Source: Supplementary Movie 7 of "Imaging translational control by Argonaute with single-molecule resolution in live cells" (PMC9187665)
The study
The authors built a reporter mRNA whose translation can be followed in living human U2OS cells while a chosen protein, here Argonaute2 (Ago2), is tethered to it, to test how Ago2 affects translation of single mRNAs.

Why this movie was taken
It is a sample harringtonine experiment in one cell expressing tetherable Ago2. Harringtonine blocks translation initiation but not elongation; it is added at time 0 (frame 5). Left panel, merge: red, reporter mRNA (JF646 HaloTag-MCP); green, translation (Cy3 anti-FLAG Fab, which binds the FLAG-tagged reporter protein, both nascent chains and finished protein; the finished protein, KDM5B, is nuclear); blue, tetherable Ago2 (EGFP). Right panel: the translation channel alone, in grayscale. Volumes of 13 planes, 0.5 µm apart, were taken once per minute for about 65 min; the printed clock is in minutes and starts at -4. The file's final frame appears to return to the -4 min image. Scale bars 10 µm.

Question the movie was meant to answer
Does the translation signal at the mRNAs change after harringtonine is added to a cell expressing tetherable Ago2, and if so, over what time?

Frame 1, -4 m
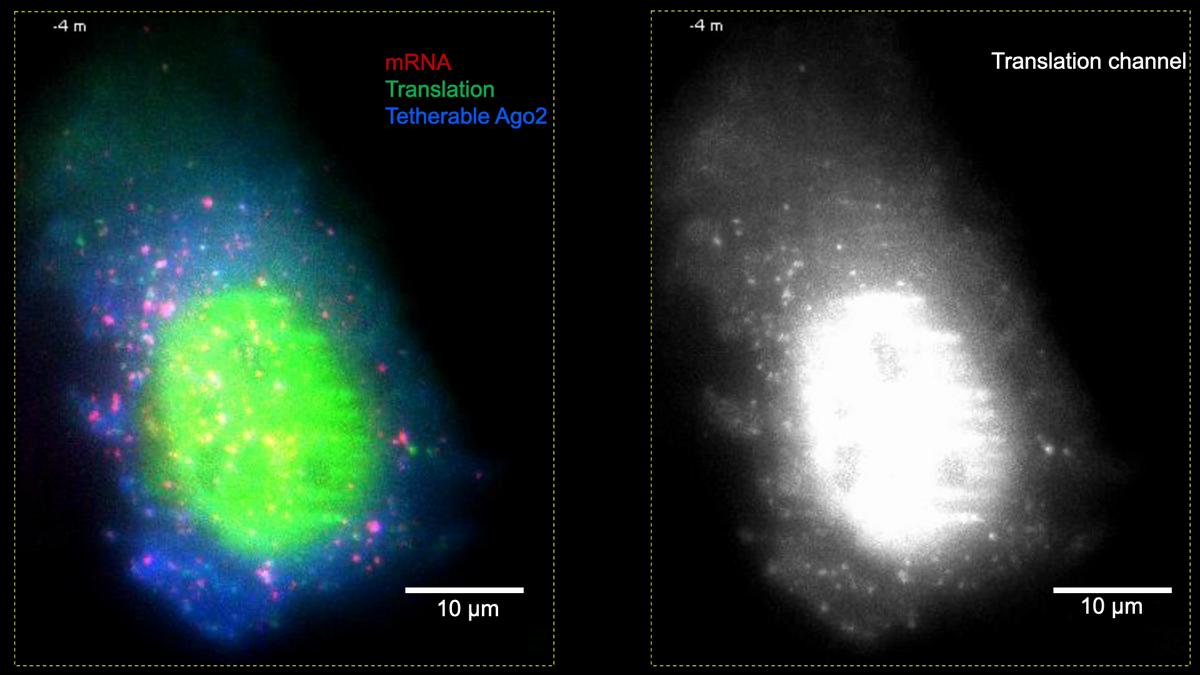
Ribosomes in this living U2OS cell are translating a reporter mRNA whose steps can be seen separately. MCP marks the mRNA, while Fab binds FLAG epitopes as they emerge from ribosomes, so several nascent chains on one mRNA make a bright spot. Finished KDM5B is released and imported into the nucleus, carrying Fab with it. EGFP-Ago2 is built to bind this mRNA, mimicking the recruitment that small RNAs normally direct.

Harringtonine will soon block new initiation while loaded ribosomes keep elongating. Freely moving ribosomes should run off, dimming the spots, in other reporters typically over minutes to tens of minutes. Slow or stalled ribosomes would hold their chains longer, so the rate of loss tests whether Ago2 affects elongation.

Before the drug, the cell appears translationally active: many discrete Fab spots lie in the cytoplasm around the nucleus, some coinciding with mRNA. Many mRNA spots also carry Ago2 signal, consistent with tethering, though overlap alone cannot prove binding. The nucleus is packed with Fab signal, indicating substantial earlier protein synthesis, with dimmer patches that are probably nucleoli. That saturated signal hides translation above or below the nucleus, so the cytoplasmic spots are the useful readout.

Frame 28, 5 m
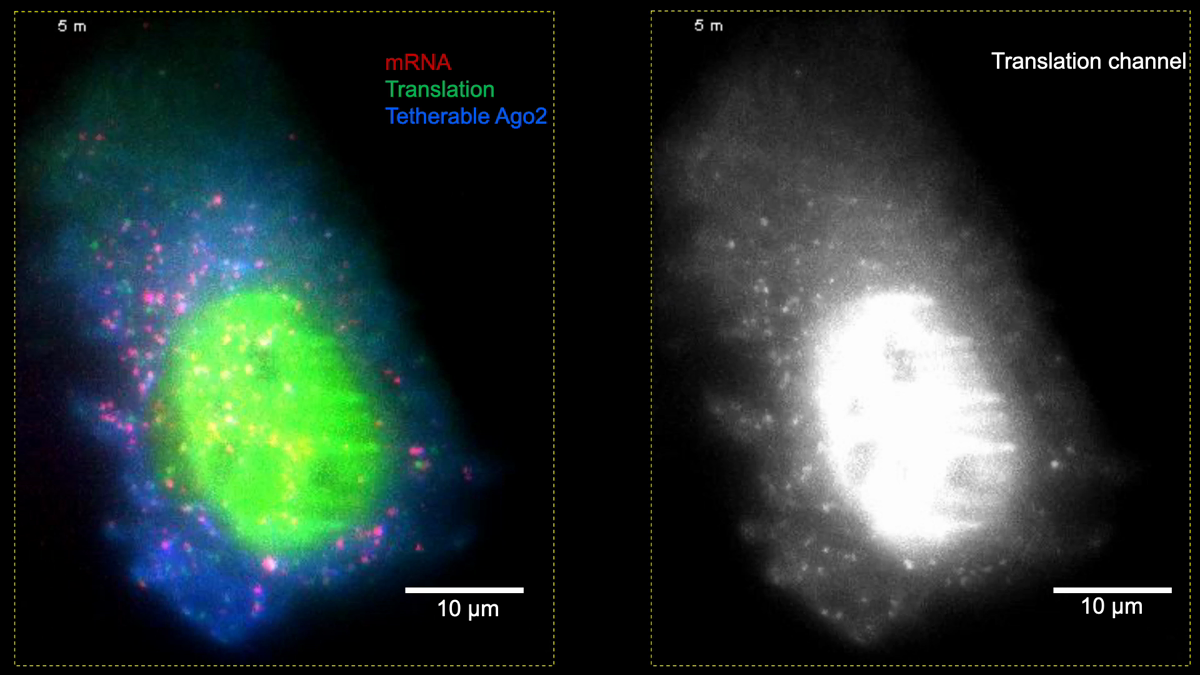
Five minutes after harringtonine, ribosomes on most reporter mRNAs have probably not finished running off: discrete Fab spots remain numerous in the cytoplasm beside and below the nucleus, and their summed signal is only about 6% below its pre-drug level. Individual spots flicker from minute to minute, before the drug as well as after it, as mRNAs move through focus, so one dimming spot cannot be read as chain release.

This is too early to infer stalling. Another harringtonine study in U2OS cells allowed about 1 min for the drug to enter (PMC4889334), and a ribosome that had just started must still make about 1,870 amino acids, KDM5B plus the FLAG tag. At the 3 to 13 amino acids per second reported for single-mRNA reporters, with 10 for a KDM5B reporter (PMC6816579), that takes about 2.5 to 10 min. Until then, labelled chains stay attached to the mRNA.

The mRNAs persist and many still overlap Ago2, so neither tethering nor the drug has caused obvious widespread mRNA loss. The nucleus stays full of Fab signal, as expected for KDM5B already made.

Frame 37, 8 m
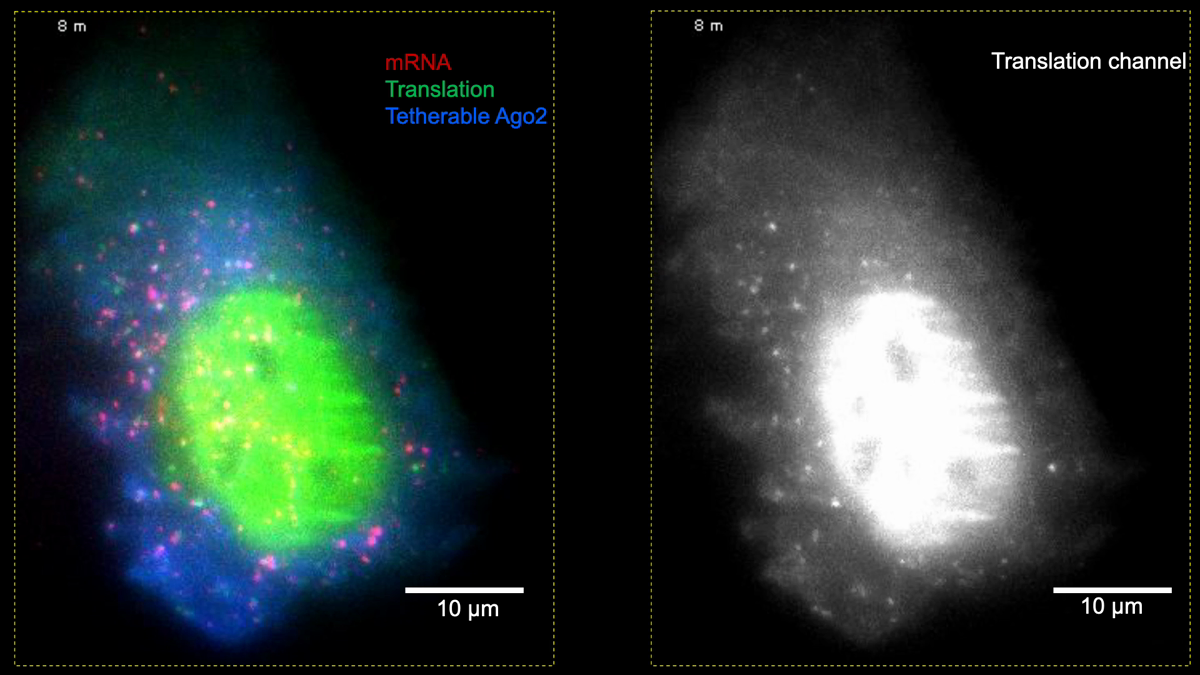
Run-off, if it has begun, is still slight: 8 min after harringtonine, summed Fab-spot signal is only about 10% below its pre-drug level and Fab spots coincide with mRNAs as often as before the drug. Discrete spots persist in the cytoplasm beside the nucleus, and a bright one near the opposite cell edge has lasted since before the drug. A bright group of mRNAs at the lower nuclear edge keeps its MCP signal while its Fab signal weakens by 8 min, which would fit ribosomes releasing their chains, but movement through focus could do the same and the change is no larger than the minute-to-minute flicker.

Persistent spots do not yet mean stalling. The published elongation rates give about 2.5 to 10 min to make tagged KDM5B, so 8 min is late for fast ribosomes but not for slow ones, and drug entry adds about a minute. A spot could also hold a few slow ribosomes after most have left. The mRNAs remain numerous and many still overlap Ago2, so loss of mRNA cannot account for a general drop in Fab signal.

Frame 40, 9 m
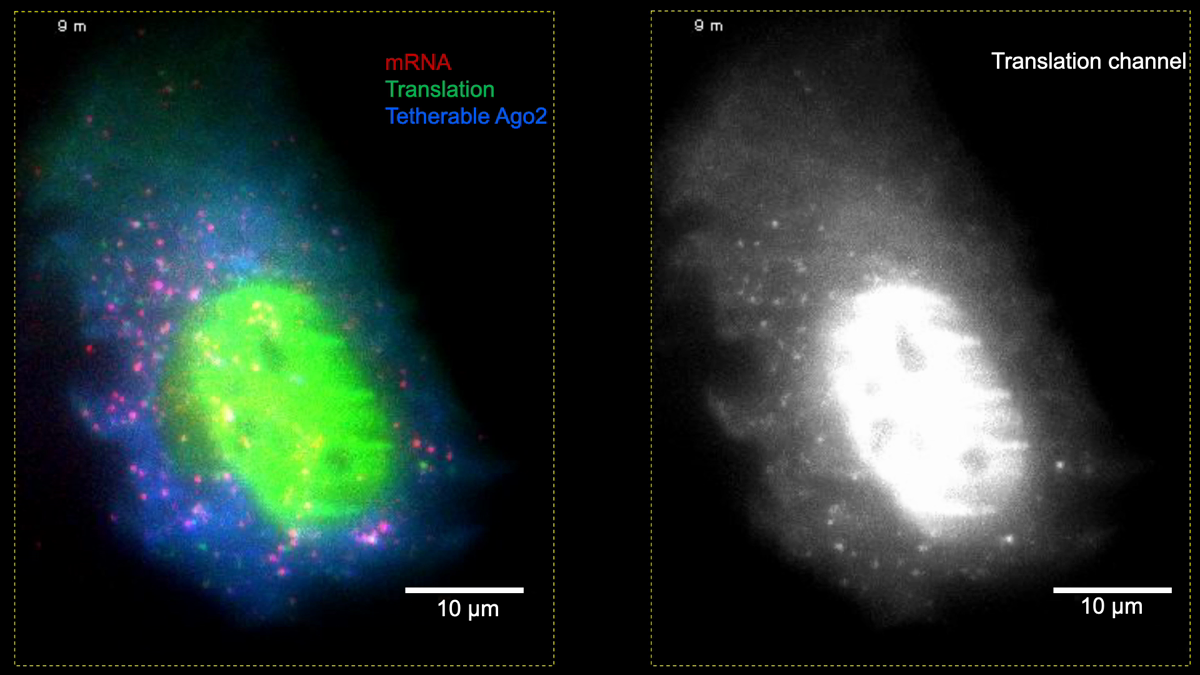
The cell contracts in this minute: its lower margin pulls in by about 2.4 µm and the nucleus moves about 1.5 µm away from that margin while its projected area falls by roughly a tenth, although the cytoplasm on the far side of the nucleus moves only about 0.5 µm. The nucleus had already been narrowing slowly since about 2 min. Release of adhesions at the lower margin is a likely cause, but the movie shows neither adhesions nor actin, so a response to the drug cannot be told from ordinary motility.

Nascent chains are still held on some reporter mRNAs, and there is no cell-wide step of run-off. Fab spots remain scattered beside and below the nucleus, with summed signal about 10% below the pre-drug level, and the bright one near the opposite cell edge persists.

An mRNA group at the lower nuclear edge carries a bright Fab spot that was not evident a minute ago. With initiation blocked, chains should not be gained, so the contraction probably brought a translating mRNA or a focus change to this place, though some initiation could persist. Single-spot changes are therefore weak evidence here. mRNAs remain abundant, many overlapping Ago2, so neither stalling nor an Ago2 effect can yet be distinguished from ordinary elongation.

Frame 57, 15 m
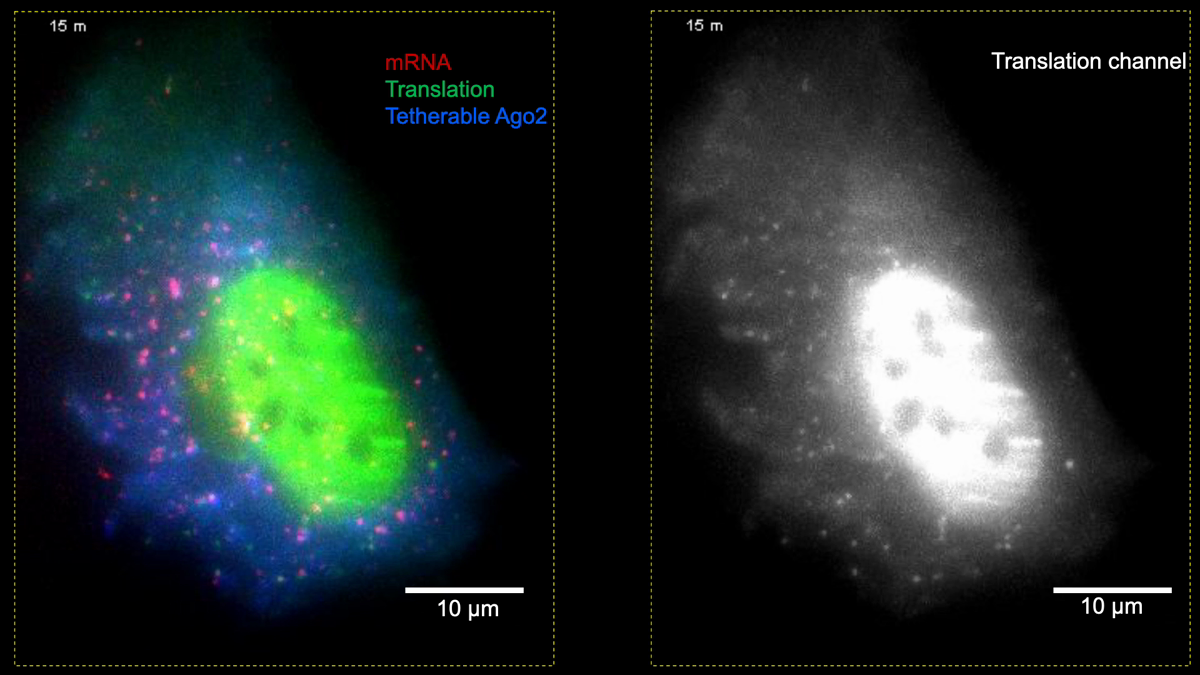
Run-off now looks partial but slow: 15 min after harringtonine the summed Fab-spot signal is about a quarter below its pre-drug level, because spots beside and below the nucleus have dimmed, while about as many mRNAs as before still carry a Fab spot. The group at the lower nuclear edge stays bright to about 13 min and is dimmer at 15 min. This fits ribosomes finishing their chains without replacement, although photobleaching or focus could contribute.

mRNA spots are as numerous as before the drug and many still overlap Ago2, so mRNA loss does not explain the weaker Fab signal. The surviving spots are becoming informative, since 15 min exceeds the 2.5 to 10 min that published rates allow for making tagged KDM5B. In U2OS cells carrying another reporter without tethered Ago2, only about 5 to 10% of mRNAs kept a bright signal 15 min after harringtonine (PMC4889334). Slow elongation, incomplete block and a difference between reporters remain possible. The bright spot near the opposite edge persists, but I cannot match it confidently to an mRNA, so it may not be a translation site.

After the abrupt contraction, the nucleus drifts another 2 µm and keeps narrowing, and more probable nucleoli become distinct. A change in nuclear shape or height, or bleaching of Fab, is more likely than a specific translational response.

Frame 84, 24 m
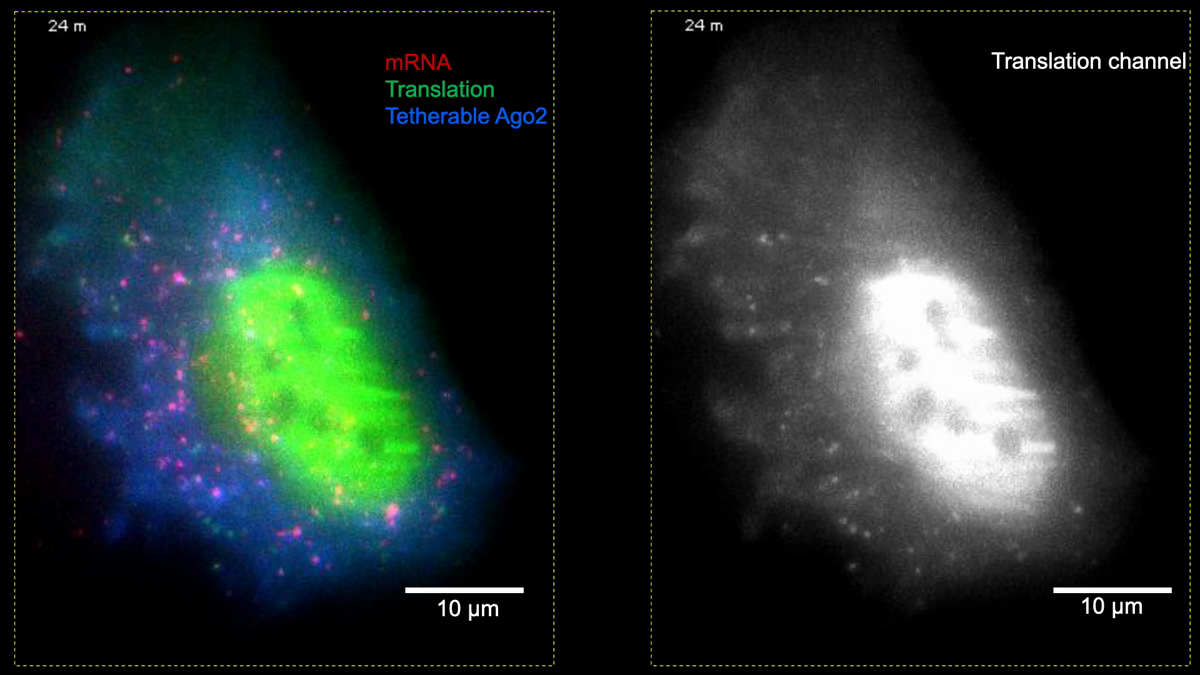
Many reporter mRNAs have probably still not cleared their ribosomes: at 24 min after harringtonine the summed Fab-spot signal is about two thirds of its pre-drug level, down from about three quarters at 15 min, and discrete spots persist beside and below the nucleus. Even allowing for drug entry, this is well beyond the published time for making KDM5B, so slow or paused ribosomes, or incomplete block of initiation, become more plausible. Without an Ago2-free control, the delay cannot be assigned to Ago2.

Not every remaining spot is a translation site. Several faint Fab spots below the nucleus lack clear mRNA signal, so they could be finished protein in aggregates. Conversely, many mRNAs overlap Ago2 but show little Fab, fitting silencing or completed run-off.

The group at the lower nuclear edge keeps its mRNAs and its Ago2 while its Fab falls to less than half after about 17 min, as chain release without mRNA loss would look, though rearrangement within the group could contribute. A bright mRNA–Ago2 focus beside the nucleus holds together throughout this interval. Its swelling at 21 min lasts one minute, so it is probably several mRNAs kept close rather than a passing encounter. Its Fab is brighter at 24 min than at 15 min, so a translating mRNA may have joined it or come into focus.

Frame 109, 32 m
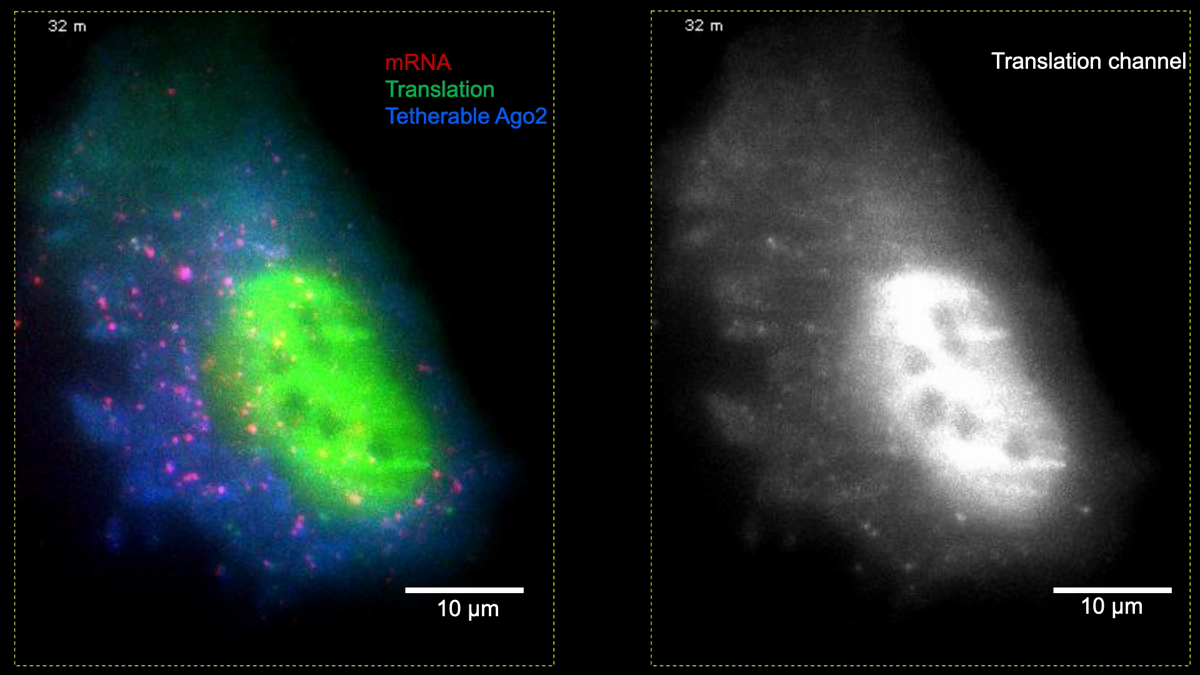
Run-off is now about half done by signal: at 32 min the summed Fab-spot signal is about 54% of its pre-drug level and the Fab at mRNA positions about 47%, while mRNA spots are almost as numerous as before the drug and often overlap Ago2. The loss is gradual, as expected if ribosomes finish at different times on different mRNAs, although bleaching of Fab may contribute.

The bright mRNA–Ago2 focus beside the nucleus stays bright in MCP and Ago2 while its Fab flickers and is weaker at 32 min than at 24 to 26 min, which would fit chain release without mRNA decay but is not yet a clear loss. By contrast, the group at the lower nuclear edge largely disappears after 28 min, through dispersal, focus change or decay, so its lost Fab says nothing about run-off.

Fab spots still lie on mRNAs more often than chance, and the bright one near the opposite cell edge persists beside mRNA. Slow or stalled ribosomes could explain the mRNA-linked spots, and aggregated finished protein the others. Ago2's role still needs the untethered control.

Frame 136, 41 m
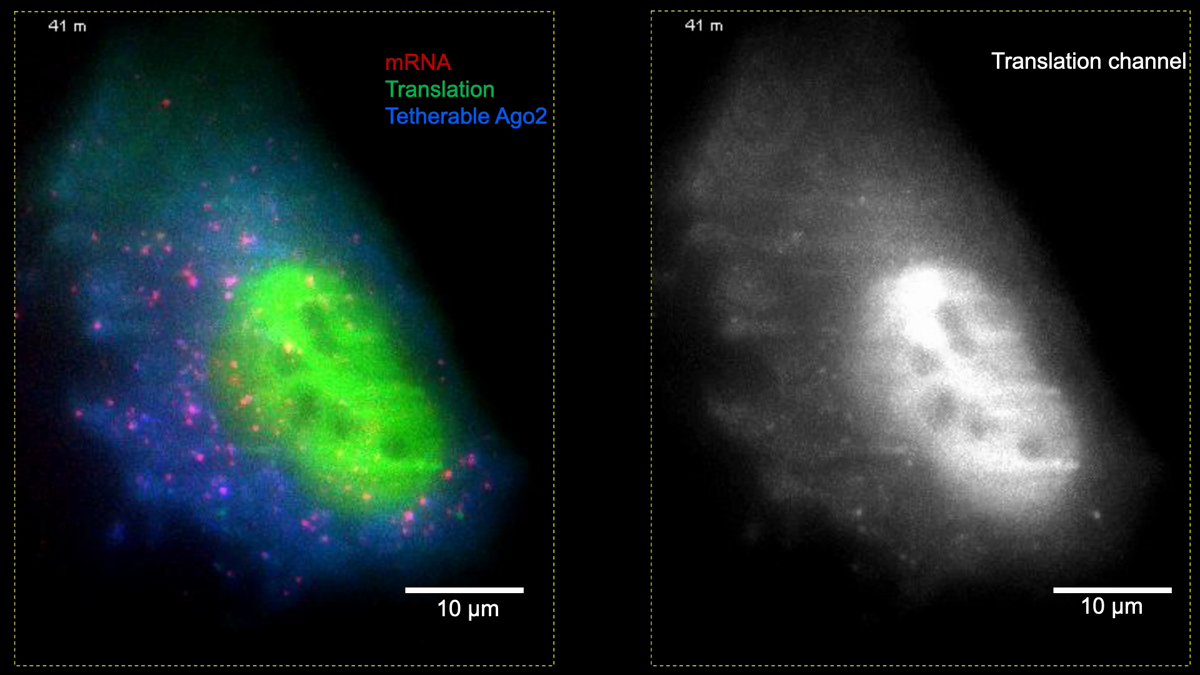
Run-off continues at much the same pace rather than levelling off: between 32 and 41 min the summed Fab-spot signal falls from about 54% to 42% of its pre-drug level, and roughly half as many mRNAs as before the drug still carry a Fab spot beyond chance. mRNAs are still plentiful and many overlap Ago2.

Some of the fading is not chain release. The nucleus is less saturated, and the bright mRNA-free Fab spot near the opposite cell edge has dimmed by about a third since 15 to 18 min, although the diffuse cytoplasmic Fab has hardly changed. Bleaching, focus or loss of Fab could do this. That spot, and some below the nucleus, lack clear matching mRNA and are more likely finished protein in aggregates than stalled ribosomes.

The bright mRNA–Ago2 focus beside the nucleus keeps its MCP and Ago2 but becomes more compact, and its Fab disappears after about 36 min. It is a clear example of translation signal lost while the mRNAs stay. Below the nucleus, one Ago2-rich spot persists and carries MCP signal too. It could be reporter mRNA in a P-body, where Ago2 is known to gather, but no P-body marker is shown.

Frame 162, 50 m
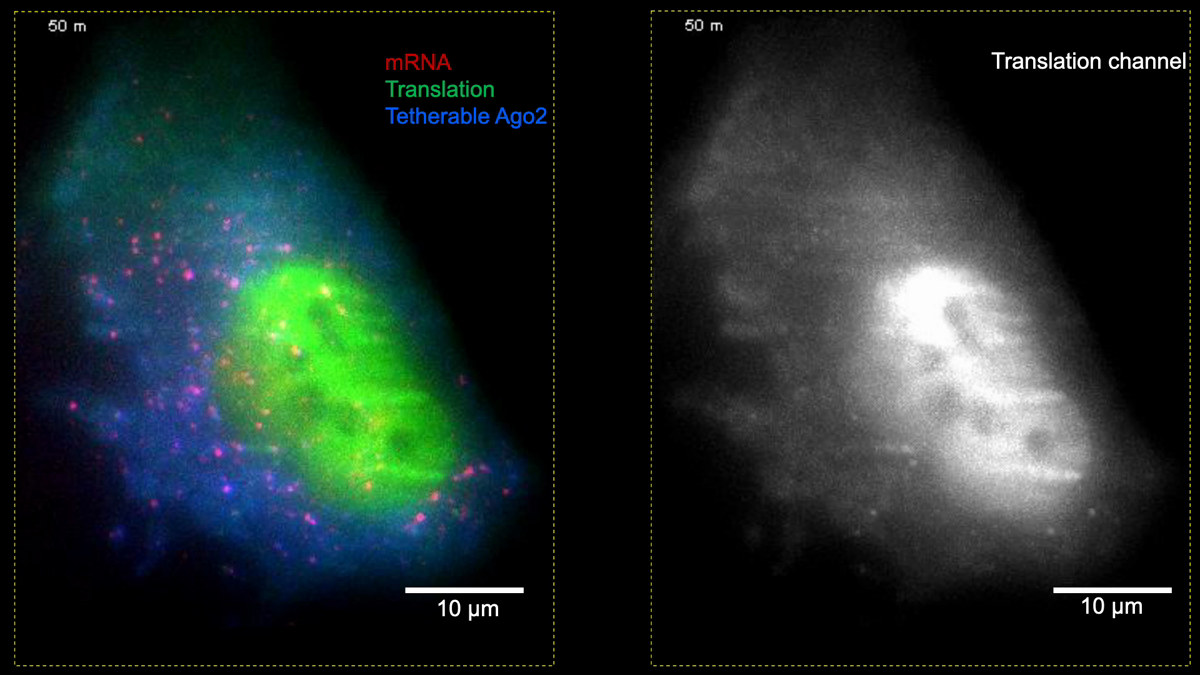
Run-off is nearing its end but still moving: between 41 and 50 min the summed Fab-spot signal falls from about 42% to 33% of its pre-drug level, and the brighter spots drop by more than half. Most reporter mRNAs beside and below the nucleus now lack distinct Fab and many overlap Ago2, so translation signal has largely gone while the mRNA persists, though about one mRNA in ten still carries Fab, more than chance predicts. mRNAs lying over the nucleus also overlap Fab, but finished KDM5B there would produce this without translation.

The Fab spot near the opposite cell edge persists, dimmer, without a clear mRNA partner, strengthening the case for aggregated protein over a stalled ribosome. The granule below the nucleus also lasts with both its Ago2 and its mRNA signal, fitting a stable body, possibly a P-body. Nearby mRNAs gather and separate from minute to minute, so their groups are not fixed.

Linear Fab bands across the nucleus are more distinct as its saturation falls. A similar streak lies just outside its lower edge, as it has on and off since about 8 to 10 min. In another cell of this study, streaks of this kind beside the nucleus outlast puromycin, which clears most nascent-chain spots within about a minute, so the streak is probably not nascent chains. Nuclear folds or fibres pressing on the nucleus could explain the bands.

